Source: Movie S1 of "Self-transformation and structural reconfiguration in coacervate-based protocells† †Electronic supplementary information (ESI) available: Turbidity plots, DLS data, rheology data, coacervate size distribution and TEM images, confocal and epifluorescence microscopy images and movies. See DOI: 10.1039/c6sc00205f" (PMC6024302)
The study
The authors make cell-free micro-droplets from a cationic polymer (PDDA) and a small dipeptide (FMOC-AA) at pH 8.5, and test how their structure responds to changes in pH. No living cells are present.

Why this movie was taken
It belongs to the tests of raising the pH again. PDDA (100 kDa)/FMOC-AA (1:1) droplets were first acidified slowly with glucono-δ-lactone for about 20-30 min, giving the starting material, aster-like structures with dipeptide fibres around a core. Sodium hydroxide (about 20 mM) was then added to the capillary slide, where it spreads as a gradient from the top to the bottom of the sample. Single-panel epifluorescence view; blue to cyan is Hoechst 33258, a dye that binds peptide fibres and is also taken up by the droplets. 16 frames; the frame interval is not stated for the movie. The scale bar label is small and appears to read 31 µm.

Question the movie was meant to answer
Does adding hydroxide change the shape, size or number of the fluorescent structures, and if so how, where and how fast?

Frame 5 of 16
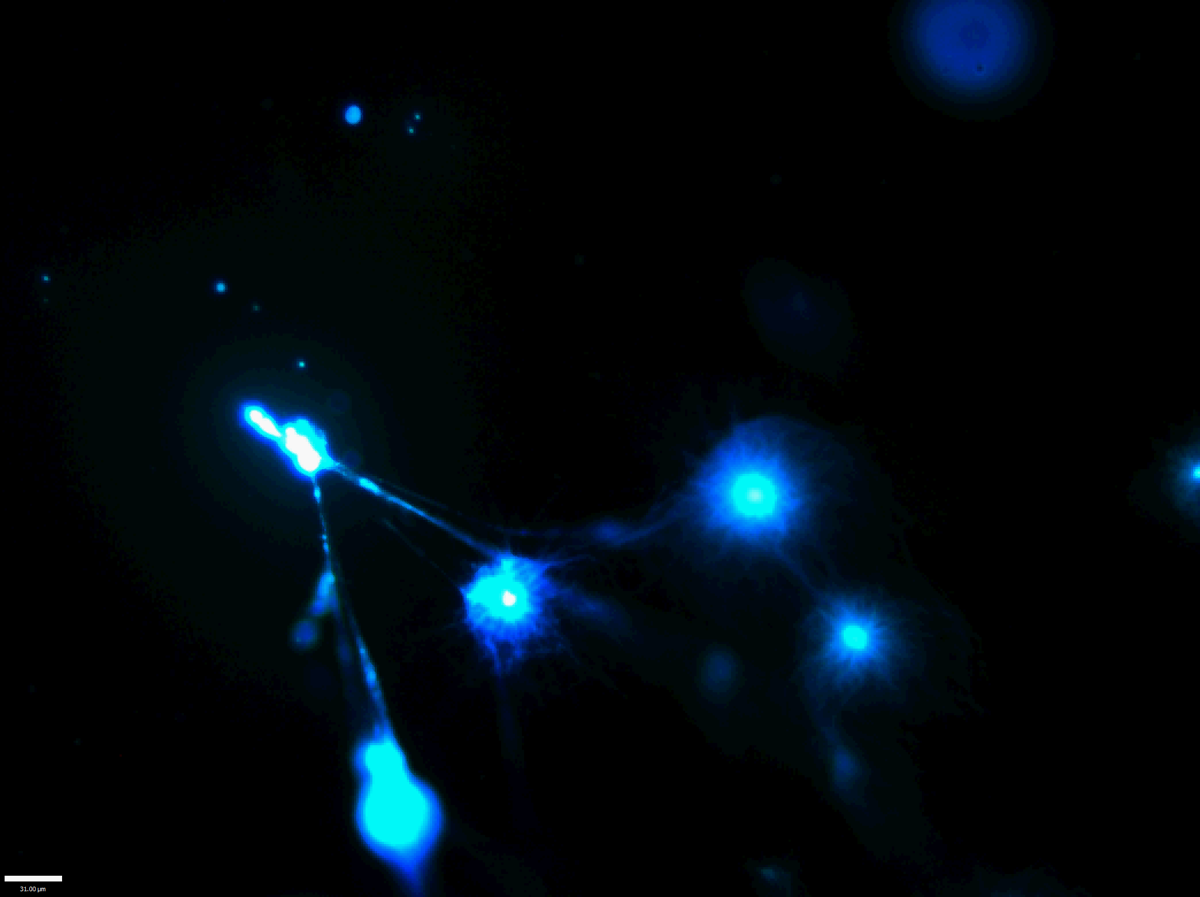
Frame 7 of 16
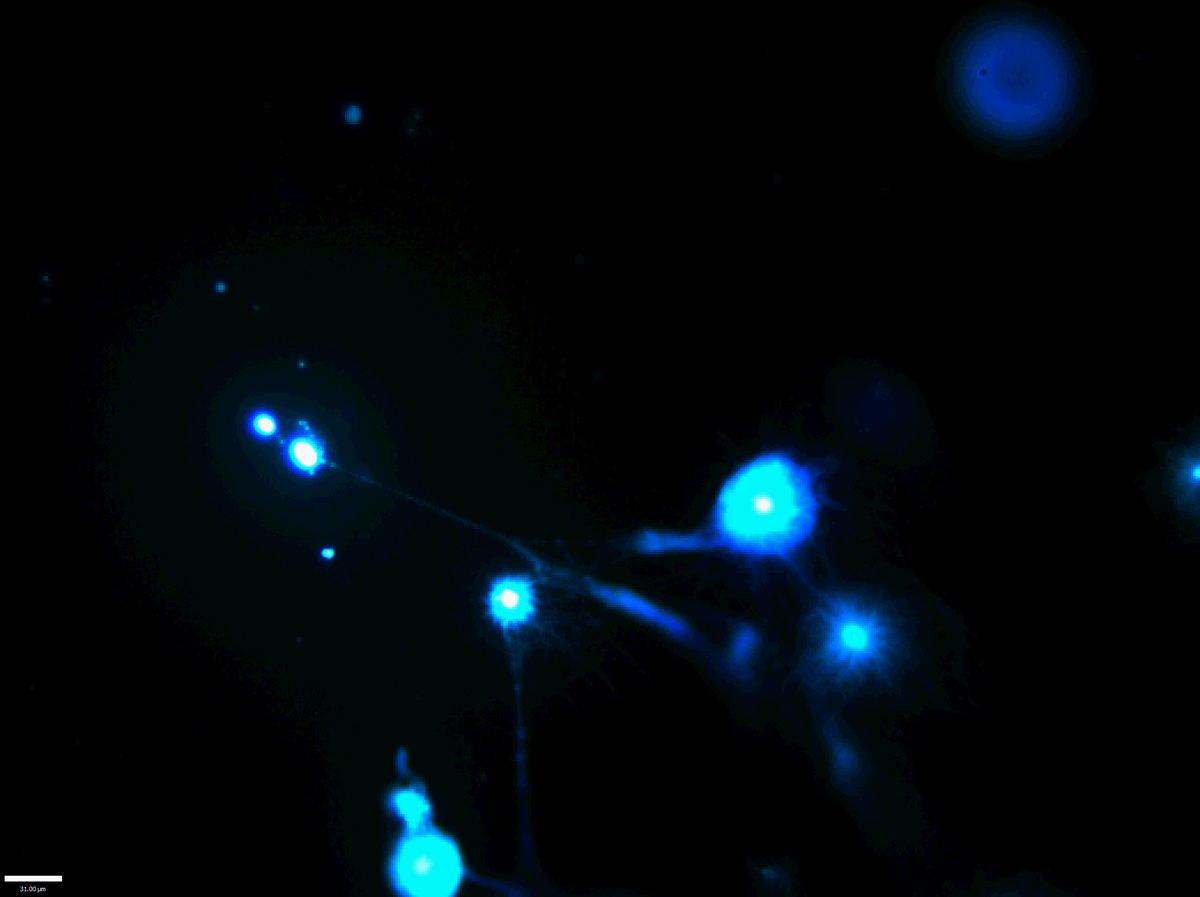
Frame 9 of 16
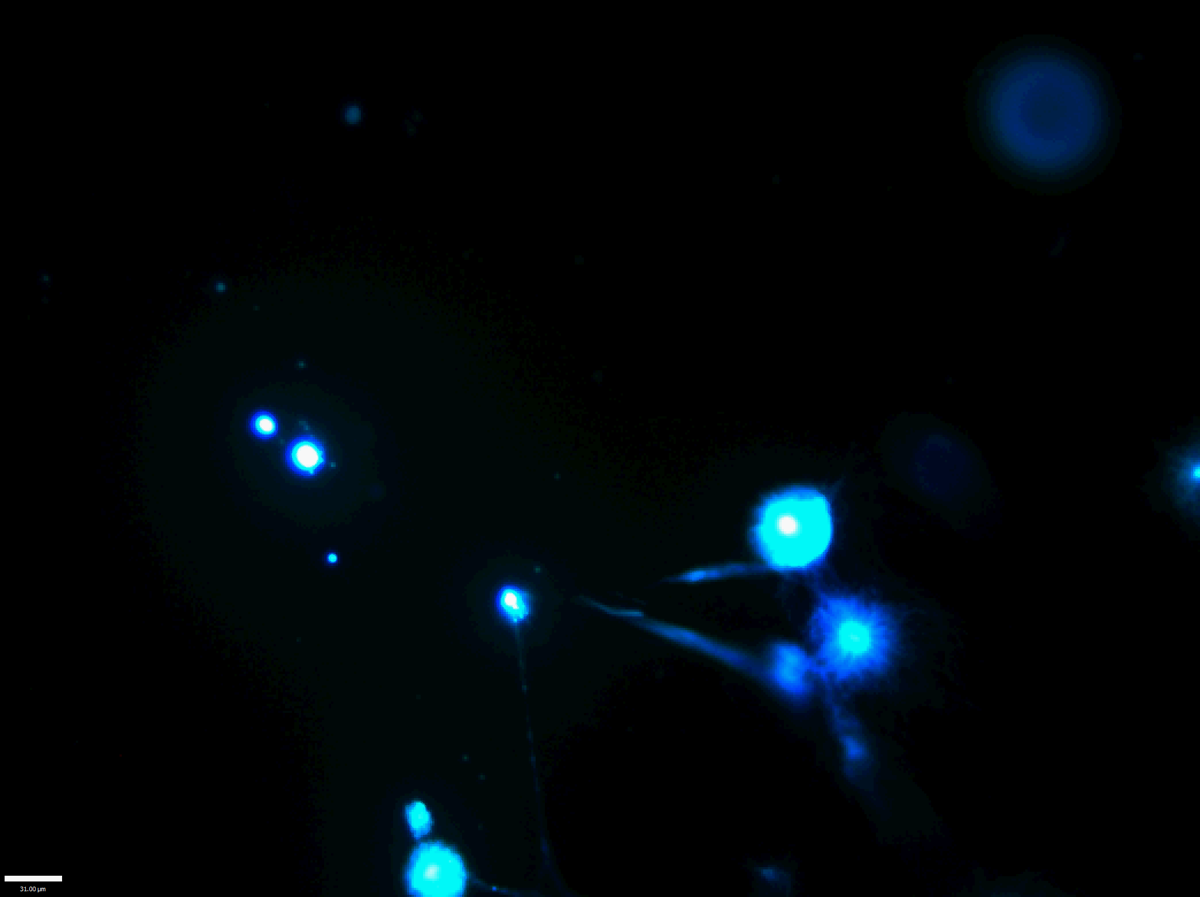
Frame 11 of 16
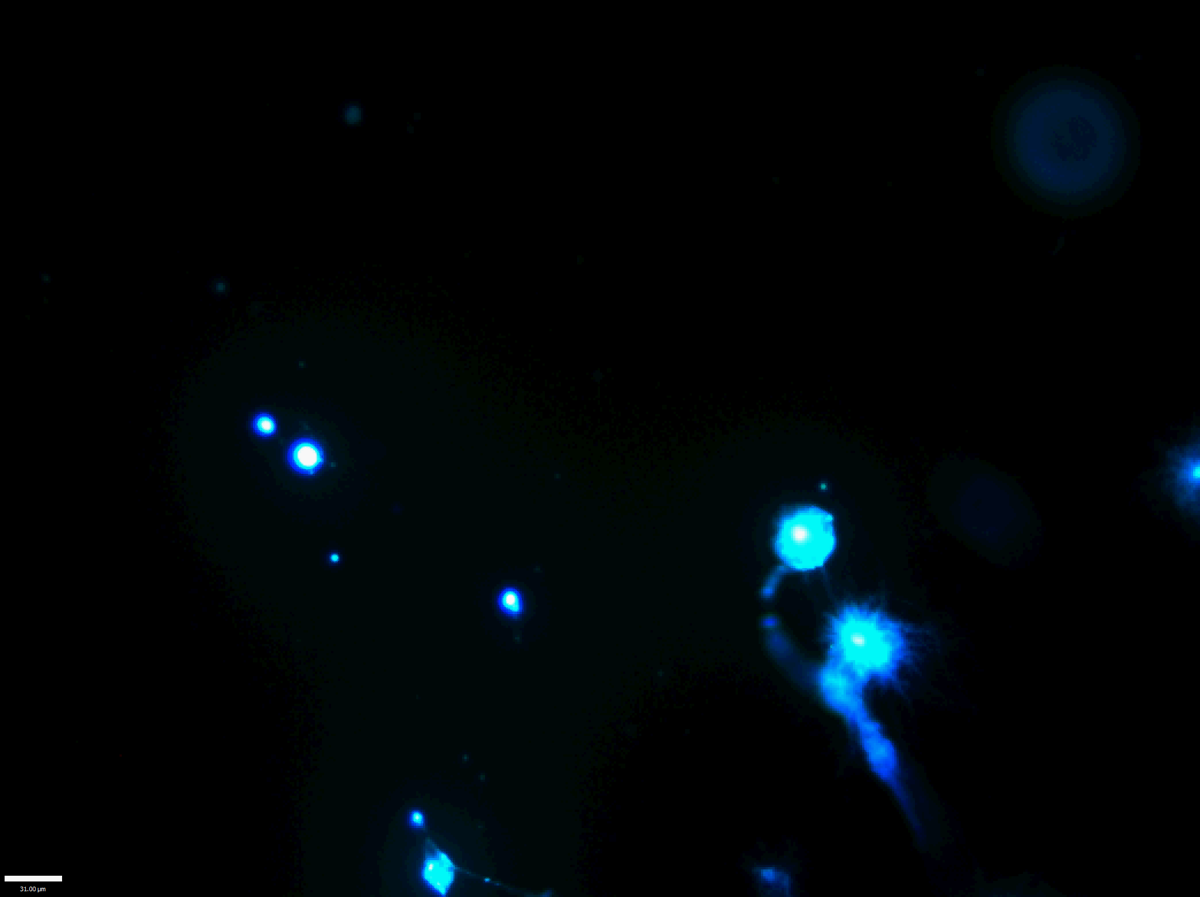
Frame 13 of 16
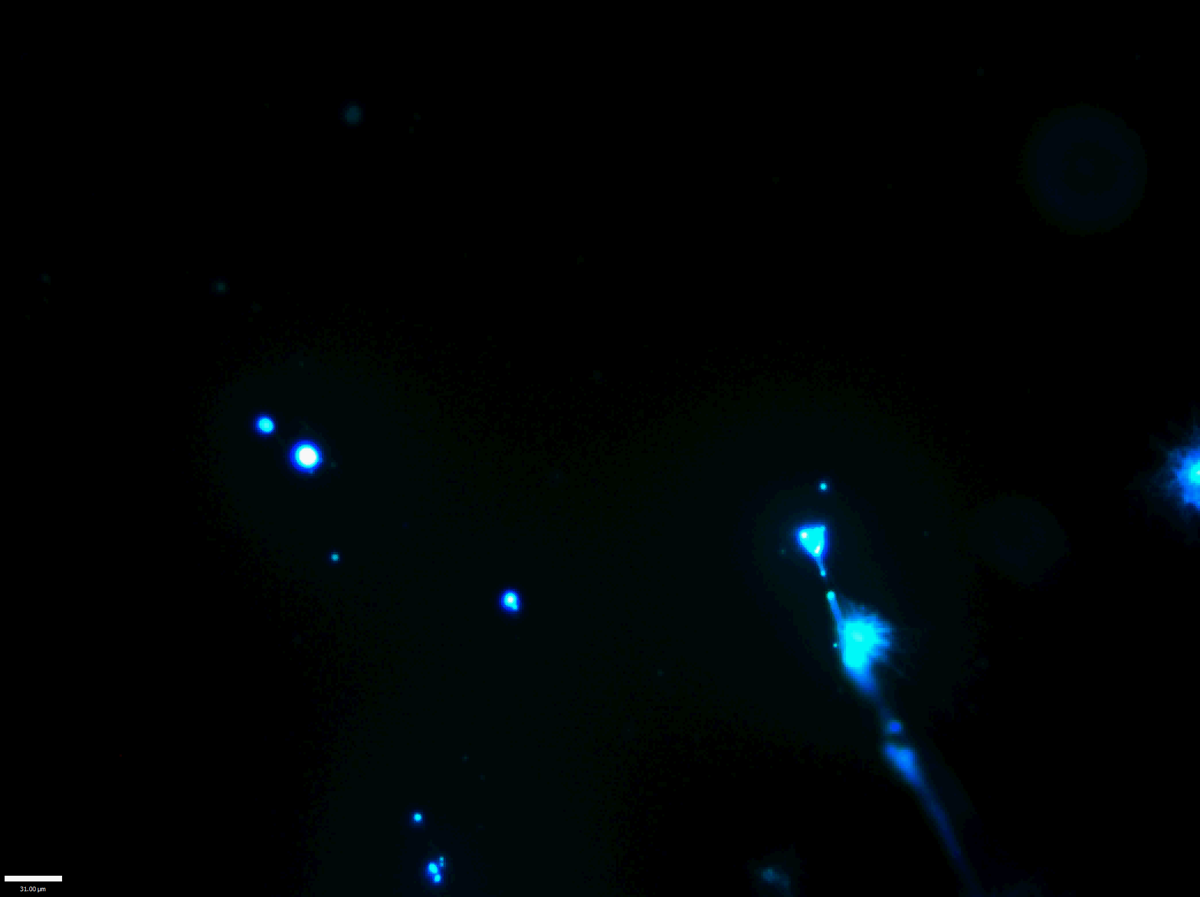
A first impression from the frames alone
The larger right-hand aster recoils and then slows after its link is cut, unlike steadily drifting tracers. Seen: the aster is nearly still through frame 6, shifts by roughly 10 µm per frame in frames 6-8 as the long link to the mass thins and disappears, then moves less each frame and almost stops by about frame 12. It ends roughly 35 µm closer to the lower-right aster, which stays put. The companion, nearly still before, also starts moving toward the lower-right aster at frames 6-8. The out-of-focus disc above keeps drifting steadily through frame 14. Inference: onset at severing and decaying displacement fit release of stored tension, perhaps with pull from remaining fibres, better than flow alone. The fibre network would then be prestressed and base would act as a cutter. Distances are read by eye from contact sheets.

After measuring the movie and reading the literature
Loosened aster drifts downstream; recoil not shown
In one event, base reaches a tethered clump of peptide fibres, which moves about 35 µm and stops, but it runs along the same line as nearby debris carried by the liquid, slower than that debris, and starts before its tether is seen to break, so a spring-like recoil is not shown.

The claim cannot be tested fully here: there are no neutral beads in the aster's plane and no cord cut without flow. What follows rests on one aster in one movie.

Peptide-fibre asters turn back into droplets as hydroxide sweeps across. The first reader saw the larger right-hand aster jump when its long link was lost, slow and stop, and read stored tension. The path is real: steps of 7.4, 11.0, 6.3, 4.8, 3.7 and 0.6 µm over frames 6-12, with a second tracker agreeing in shape. Stationary asters and a bead exclude stage drift. Fig. 5a appears to crop this movie and suggests 5 s per frame.

The comparison behind the claim fails. Neither tracer drifts steadily. The disc is clipped until frame 7, then slows from 27 to about 15-19 px per frame. A faint oval passing nearer falls from 73 to 31 px per frame during frames 6-9 and to 21 by frame 13. In steps 6-10 the aster's direction (38-45 degrees) matches the oval's (41-49), and it is slower in 6 of 6 steps. Recoil along its arm would point slightly up (-9 to -18 degrees); a pull to the lower-right aster would point 55-62 degrees. Neither alone fits, though a mixture could.

Timing is also against a clean cut. The link is still continuous after the first step and gone after the second. Gradual weakening remains possible. The corona collapses in the same frames, another way of coming loose. In Movie S2, links fade and 0 of 7 cores jump, although flow there is weak or the bodies are stuck.

My reading is that base frees a tethered body, flow carries it, and fibres or glass contact stop it. A tether loaded by flow needs no prestress. Release of the link probably adds to the largest step.

Several measurements go against drag alone. The aster stops while the oval still moves. All 3 displaced bodies first move across or against the flow: the aster creeps 2.5 µm left, the companion goes up-right in frames 5-7, and the lower mass goes up-right at frames 2-3. The bridge to the neighbour brightens. Cords pulled straight by flow, or shortening fibres, could do this; the movie cannot separate them.

The authors already name hydroxide-driven flow as shearing fibres, for fission, without tracking this aster. Tethers opposing drag on droplets are known in surfactant systems. What is new is the tracking of one event; recoil is unproven.

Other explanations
1. Recoil of a prestressed network cut by base (about 8% as main cause). For: the largest step is the one in which the thread vanishes; the 2.5 µm leftward creep against flow shows the link pulled. Against: 1 of 1 onset precedes visible loss; recoil along the upper arm should point -9 to -18 degrees (arm fits in frames 8-9; the frame 6-7 fits were spoiled by an outlier), not about +40; 0 of 7 cores recoil in Movie S2. Thinning before breaking could release tension gradually, so the timing test is not decisive. A tether held in flow is loaded without built-in prestress.
2. Shortening fibres pull the aster to the lower-right aster (about 20% as main cause). For: the gap closes by a third, the bridge brightens 61 to about 247 in frames 6-10, and the early up-right movements of companion and lower mass. Against: it predicts 55-62 degrees; core steps 6-10 are 38-45 and outline steps 6-12 are 36-49. A mixture with recoil could imitate 40 degrees and is not excluded.
3. Stage drift or uneven frames (under 2%). Middle aster, bead and lower-right core stay within about 2-3 px during the event.
4. Centroid shift from collapse or saturation. Cannot give 61 px; core and outline trackers agree in direction but differ by up to 7 px per step. It could explain the small creep: the outline tracker gives about 5 px left and 1 px up in frames 1-5.

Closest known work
Nearest opened: PMC6024302 (source; passages and figures): same movie, and it already names flow with the hydroxide gradient as shearing the fibres; it does not track bodies. Left as new: only the tracking of one aster and its flow markers. PMC9454263 (passages opened): filaments pull floating droplets together by elastocapillary wrapping against Marangoni flow; same contest of tether and flow, but a millimetre surfactant system at an air-water surface and no pH cutting. PMC7511956 (passages opened): filament tethers hold droplets in place against flow drag; same tether-versus-drag idea, different system. PMC10366990 (not opened, search result): laser-cut recoil protocol in Drosophila embryos. My six searches found no paper on base-triggered recoil of Fmoc-dipeptide asters.

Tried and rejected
Disc positions before frame 7 (clipped by the edge, false zero vertical motion). Threshold blobs where bodies merge. An exponential relaxation was not fitted: six steps, unsteady flow, identity change after frame 12. The late core directions (27 and 17 degrees, steps 10-12) are not used: the outline tracker gives 37 and 45. Lower mass: the blob tracker (37 and 24 px at steps 6-8) and template tracker (5 px, search limited by the frame edge) disagree after frame 6, so its late speed is not used as evidence; its down-right run while still corded is seen in frames 4-6. Movie S2 links B-C and C-D are faint, so their severing times are approximate.

